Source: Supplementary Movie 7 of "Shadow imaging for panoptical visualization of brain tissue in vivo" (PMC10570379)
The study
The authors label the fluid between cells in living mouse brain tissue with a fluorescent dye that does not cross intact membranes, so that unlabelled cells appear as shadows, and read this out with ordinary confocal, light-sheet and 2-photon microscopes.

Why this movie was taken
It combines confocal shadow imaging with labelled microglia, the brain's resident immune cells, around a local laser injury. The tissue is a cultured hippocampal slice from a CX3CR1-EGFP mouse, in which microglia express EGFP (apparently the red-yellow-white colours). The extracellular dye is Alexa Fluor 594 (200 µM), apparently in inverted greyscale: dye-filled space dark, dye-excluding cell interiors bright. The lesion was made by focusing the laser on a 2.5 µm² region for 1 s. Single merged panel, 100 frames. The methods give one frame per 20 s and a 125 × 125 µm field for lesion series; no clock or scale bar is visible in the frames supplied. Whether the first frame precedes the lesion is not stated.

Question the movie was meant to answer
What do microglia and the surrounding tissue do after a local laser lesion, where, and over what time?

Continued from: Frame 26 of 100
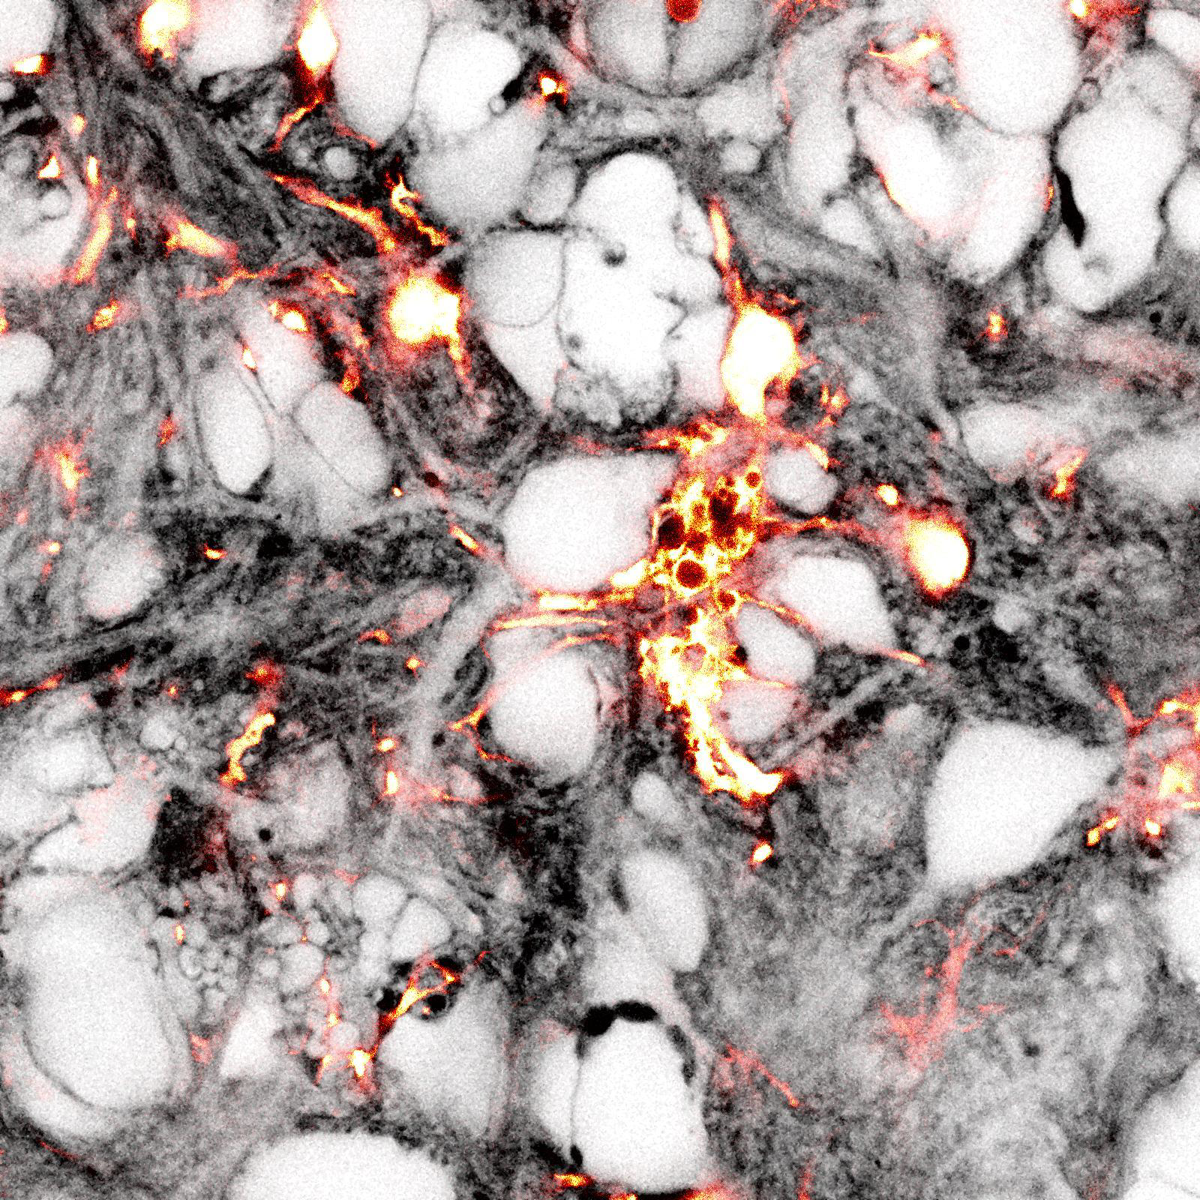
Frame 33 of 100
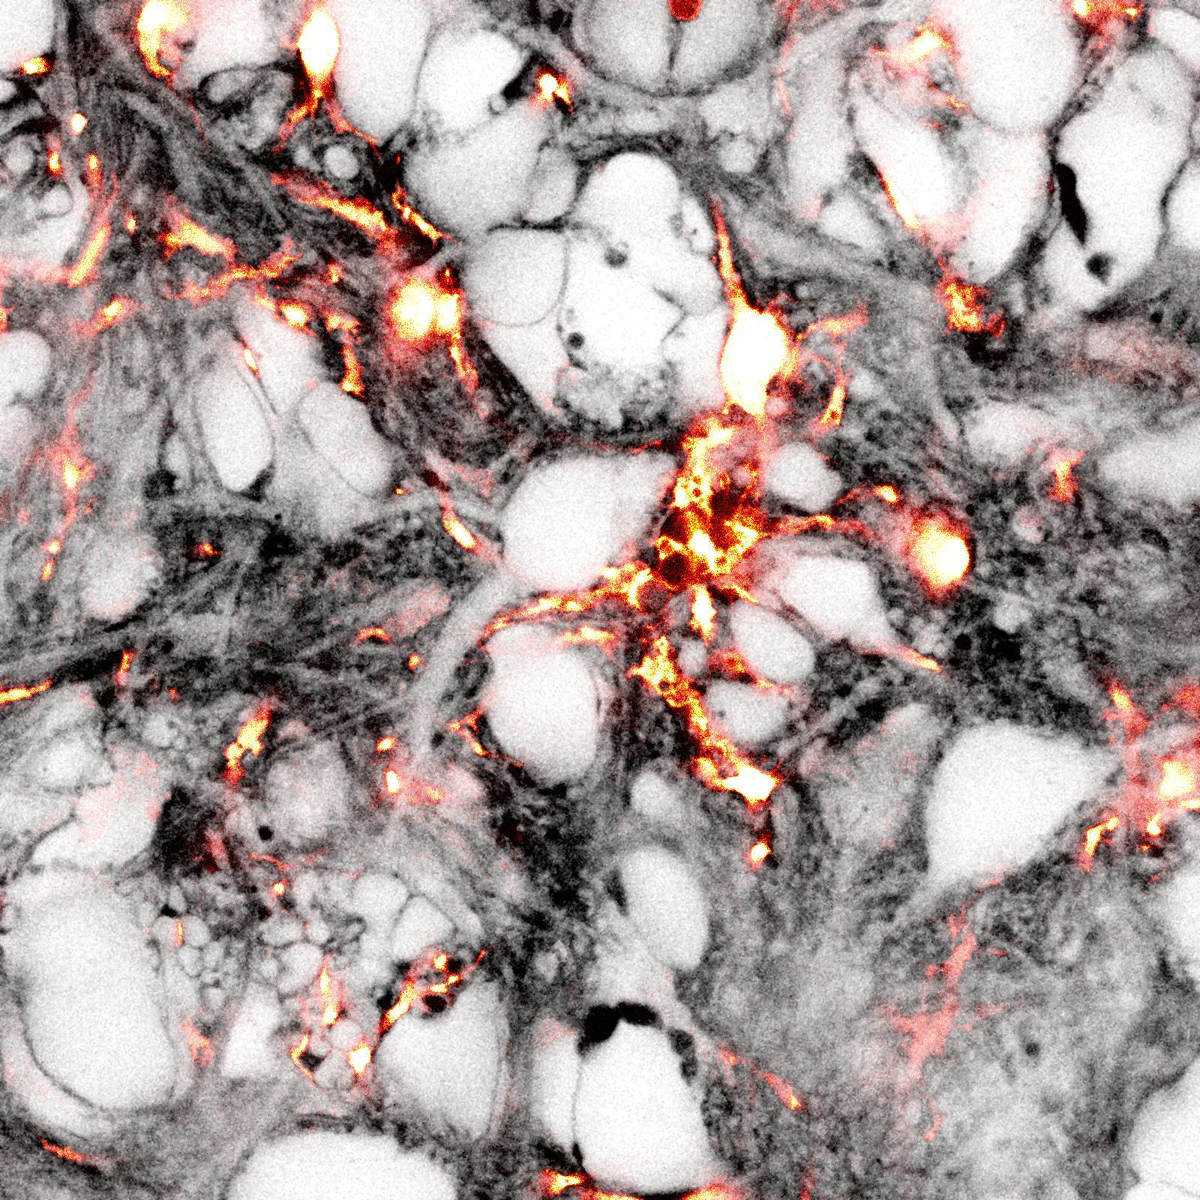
Microglia now thin out their cover over the lesion while one of them builds new arms away from it. Over seven intervals, about 2 min 20 s at 20 s per frame, the lower mass narrows from a broad patch to a strand about half as wide and pulls apart from the upper froth. Neighbouring neuronal outlines hold still, so retraction or flow of cytoplasm along the arms is more likely than a focus shift.

In the upper froth, the rimmed round space of about 3 µm lasts through the whole interval, moving about 2 µm while its EGFP rim becomes patchy. That persistence favours a vacuole over a gap between moving arms. Smaller spaces around it merge or part, so membrane turnover is still fast and lasting uptake is not shown. Just below the froth, a grey body about 3 µm across stays partly cupped by EGFP; its intermediate signal means it excludes some dye, so it could be a cell fragment being wrapped or a neurite crossing the plane.

The soma above sends out a thin filament midway that branches and thickens within a few frames, so it appears to resume exploring. A separate EGFP tuft appears far to the upper right late and abruptly, perhaps partly entering the plane. Bordering neurons still exclude dye, so thinner cover has not let damage spread.

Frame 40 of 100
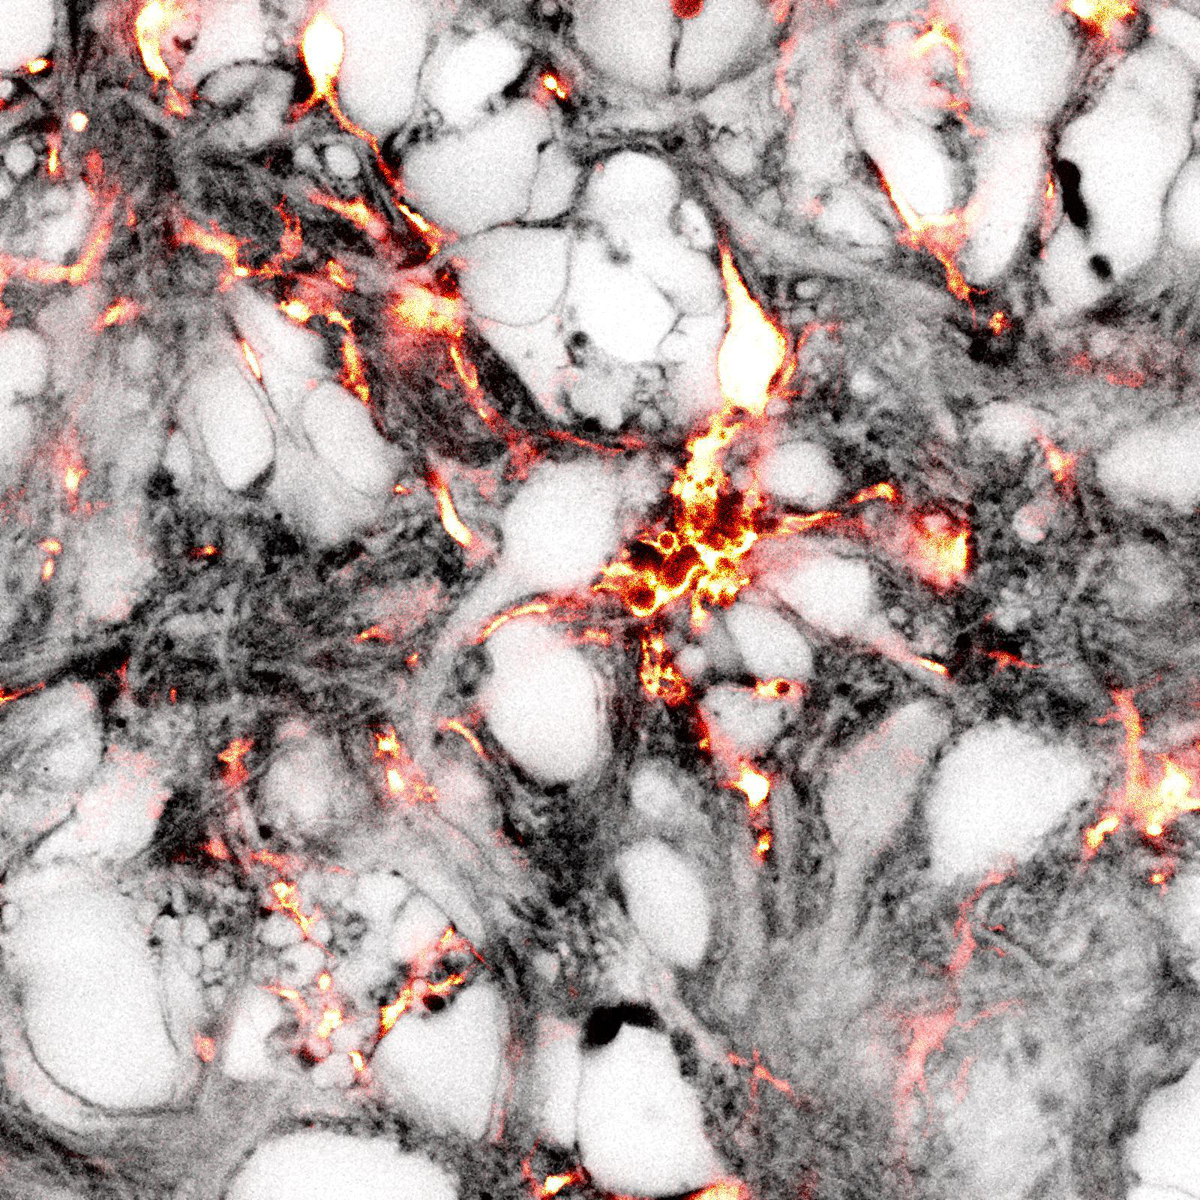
Microglia at the lesion now hold discrete dye-filled compartments, and the largest may be a wrapped cell fragment whose membrane has failed. The grey body that was partly cupped by EGFP at frame 33 darkens to dye-filled by frame 34, and a round space of about 3 µm with a complete EGFP rim lies in the same place. A sudden leak of dye into a fragment would do this, although a vacuole of trapped extracellular fluid sliding into its position would look the same. A second rimmed space, about 2 µm across, appears in the same interval. Both persist for about 2 min at 20 s per frame, and gaps between moving arms would rarely stay so round. A smaller dye-filled space appears later in an arm between the small cells below.

Recruitment may also be widening: the upper-left microglia, whose arms I described as not aimed at the injury, now has a thin one running beneath the neuronal cluster nearly to the lesion. Its soma dims and some neuronal outlines shrink, so focus drift may have revealed part of this arm. Meanwhile, the soma above loses much of its exploratory branching, and the lower strand keeps thinning. Bordering neurons still exclude dye.

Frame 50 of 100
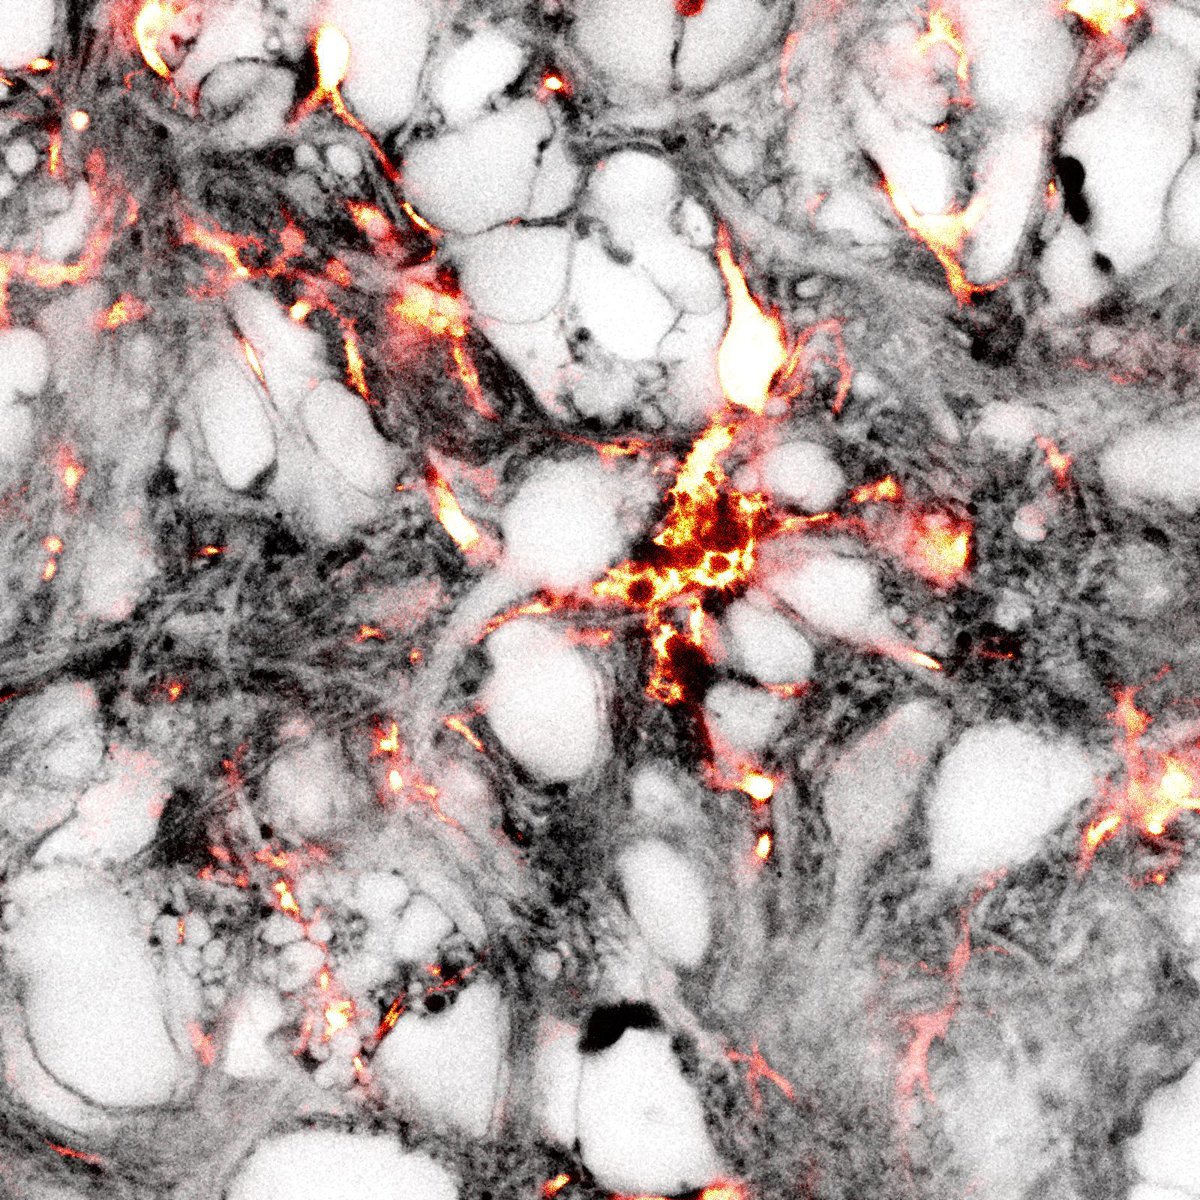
Small cell bodies or fragments beside the lesion now lose their dye barrier abruptly, so damage there is still unfolding about 15 min into the movie. Beside the lower strand, a grey round profile about 2 µm across turns dye-dark in one interval (frames 44 to 45). Two intervals later its larger, brighter neighbour, which had excluded dye steadily since the lower mass thinned, vanishes and dye-rich fluid takes its place. Neuronal outlines hold still in both intervals, so a focus shift is unlikely. Rupture fits best, because each step is complete within about 20 s at 20 s per frame, though sudden displacement could explain the larger one. Microglia respond at once: a thick EGFP rim cups the first dark space by frames 47–48, then partly opens into the widening dye-rich pocket.

In the upper froth, the larger lower-left compartment persists while its neighbours rearrange, which still favours a stable enclosed space.

The soma above regrows exploratory branches away from the injury, including a thin arc. The upper-left microglia's arm swells into a tuft beneath the neuronal cluster while outlines are steady, so it is probably probing; it dims in the last frame as the section begins to shift. Large bordering neurons still exclude dye, so the injury remains local.

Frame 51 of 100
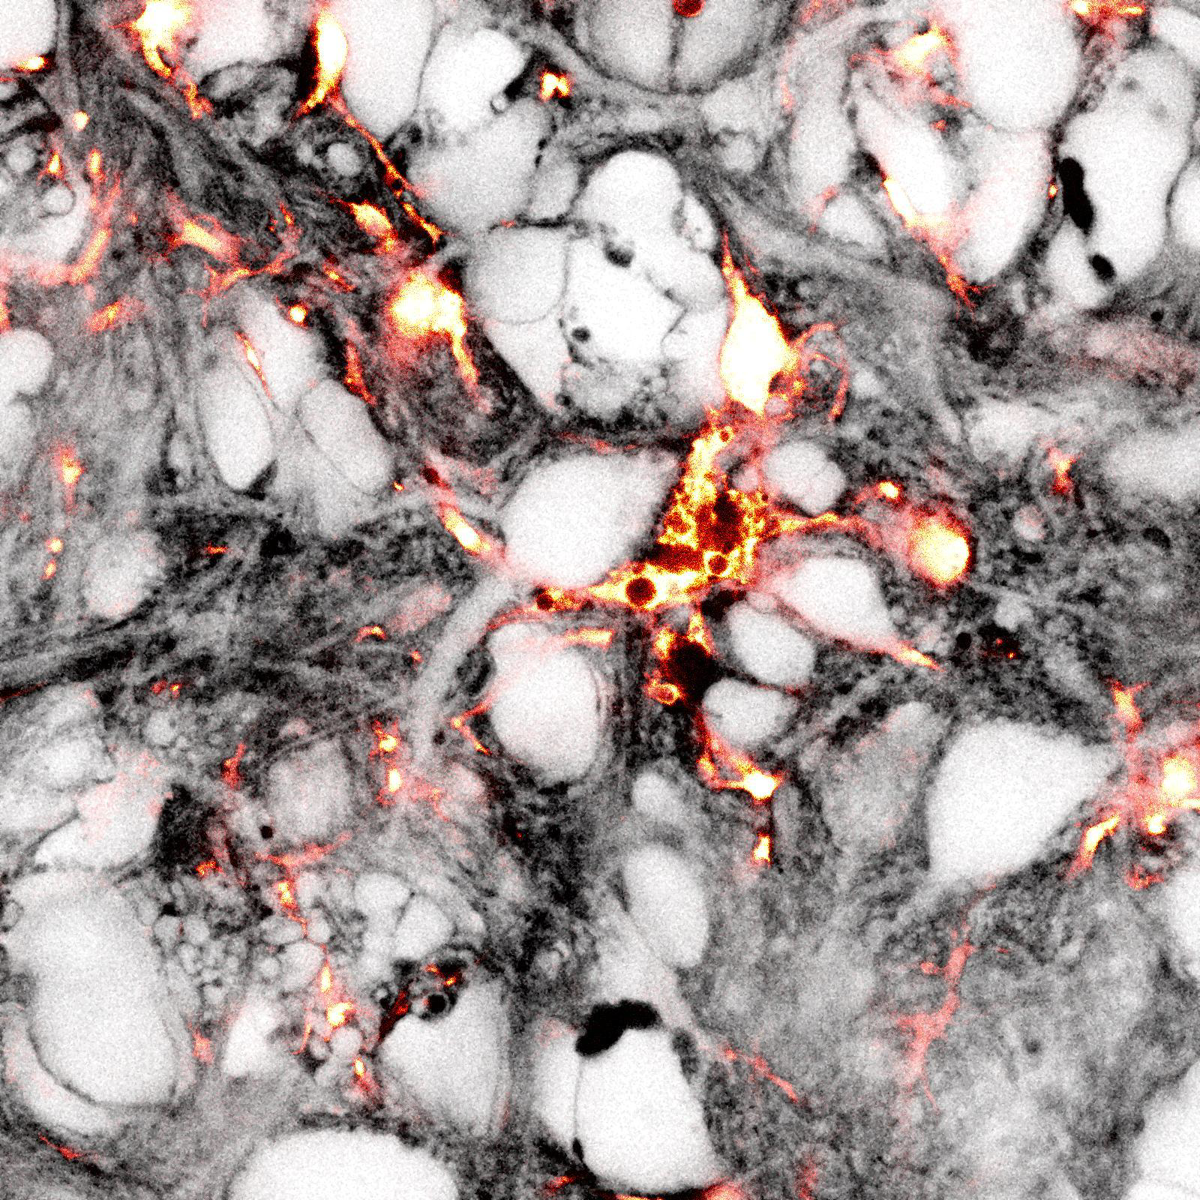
The microglia probably changed little over this single interval, because much of the apparent change fits a shift in focus. Within one frame the oval neuron beside the lesion gains a broad, tapering upper end, the upper-left and right microglial somata brighten, and distant neuronal outlines change too. Cells would be unlikely to do all this together in about 20 s.

The new plane still helps with the froth. Its larger lower-left compartment, about 3 µm across, stays round and dye-filled with a more complete EGFP rim, as expected if it is a vacuole with depth and not a slit between arms. Similar round spaces sit nearby and in the arm toward the left, although sealing and contents remain unproven.

The upper-left microglia's arm under the neuronal cluster fades as its soma brightens, so this loss is probably a change of plane and does not show that the cell withdrew. The large bordering neurons still exclude dye.

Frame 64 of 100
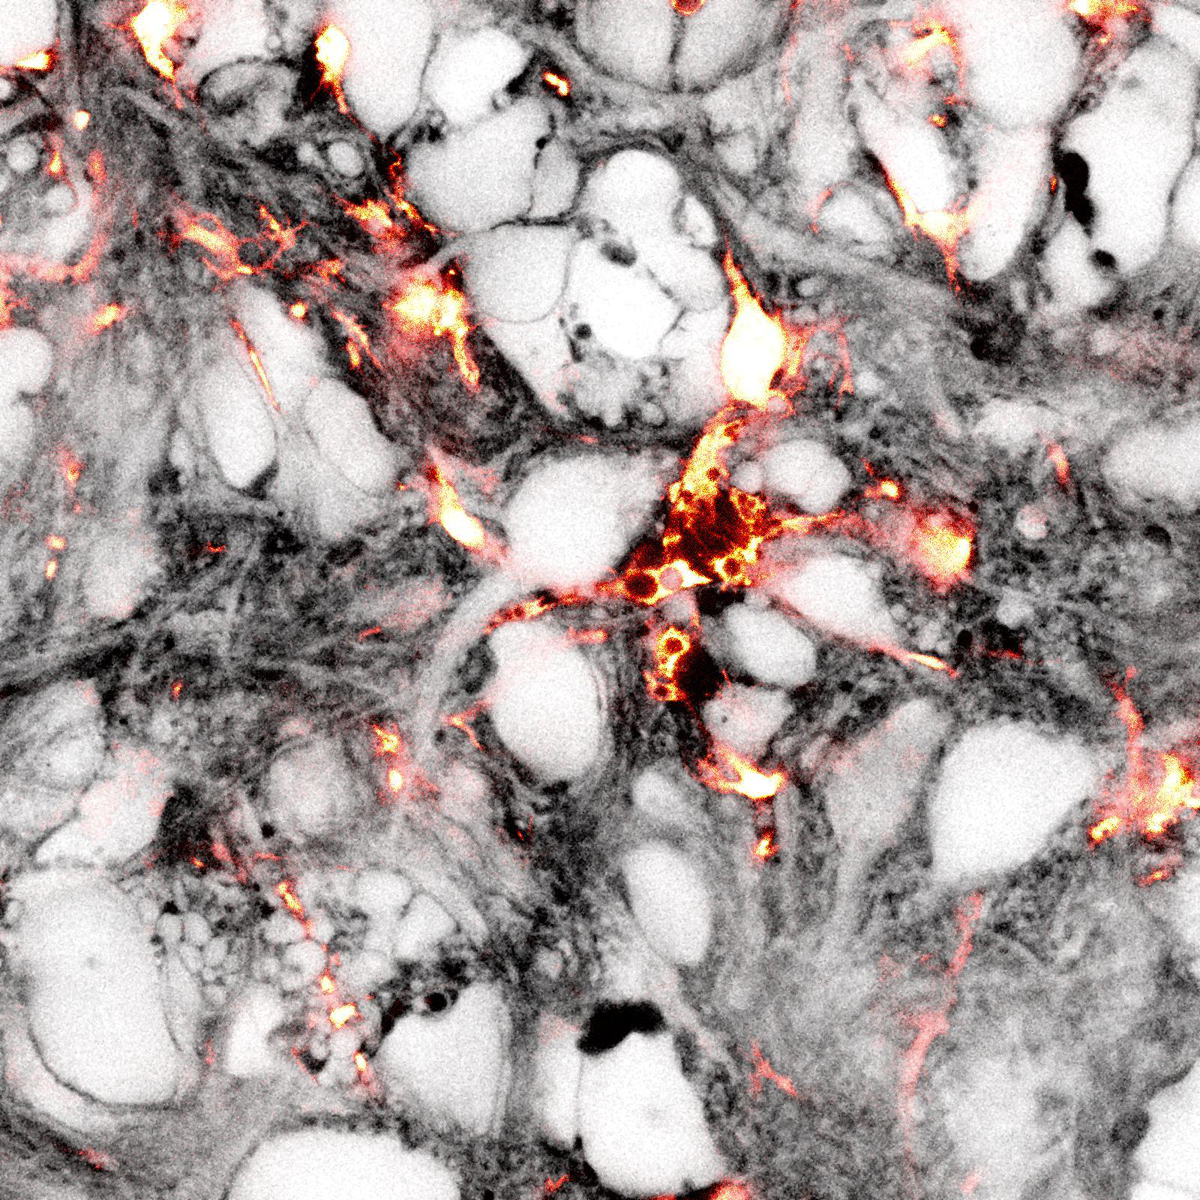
Microglia keep their vacuole-like compartments while remaking the membrane around them. The large lower-left compartment stays round, dye-filled and fully rimmed in nearly the same place through all 13 intervals, about 4 min 20 s at 20 s per frame, which strengthens the vacuole reading. In the upper froth, small pores give way to a broad dye-rich interior edged by beaded EGFP walls, so vacuoles are probably fusing or sheets parting.

The lower mass loses its short link to the froth and thins midway, then forms new rimmed round spaces within a few frames, perhaps by trapping more fluid.

Late on, a dye-excluding body about 2 µm across appears beside the large compartment, bordered by EGFP. Unlike the dye-filled spaces, it could be a membrane-bound fragment being engulfed, but a neurite passing between arms would look similar.

The right soma becomes dimmer and more diffuse, perhaps by leaving focus. The large bordering neurons still exclude dye.

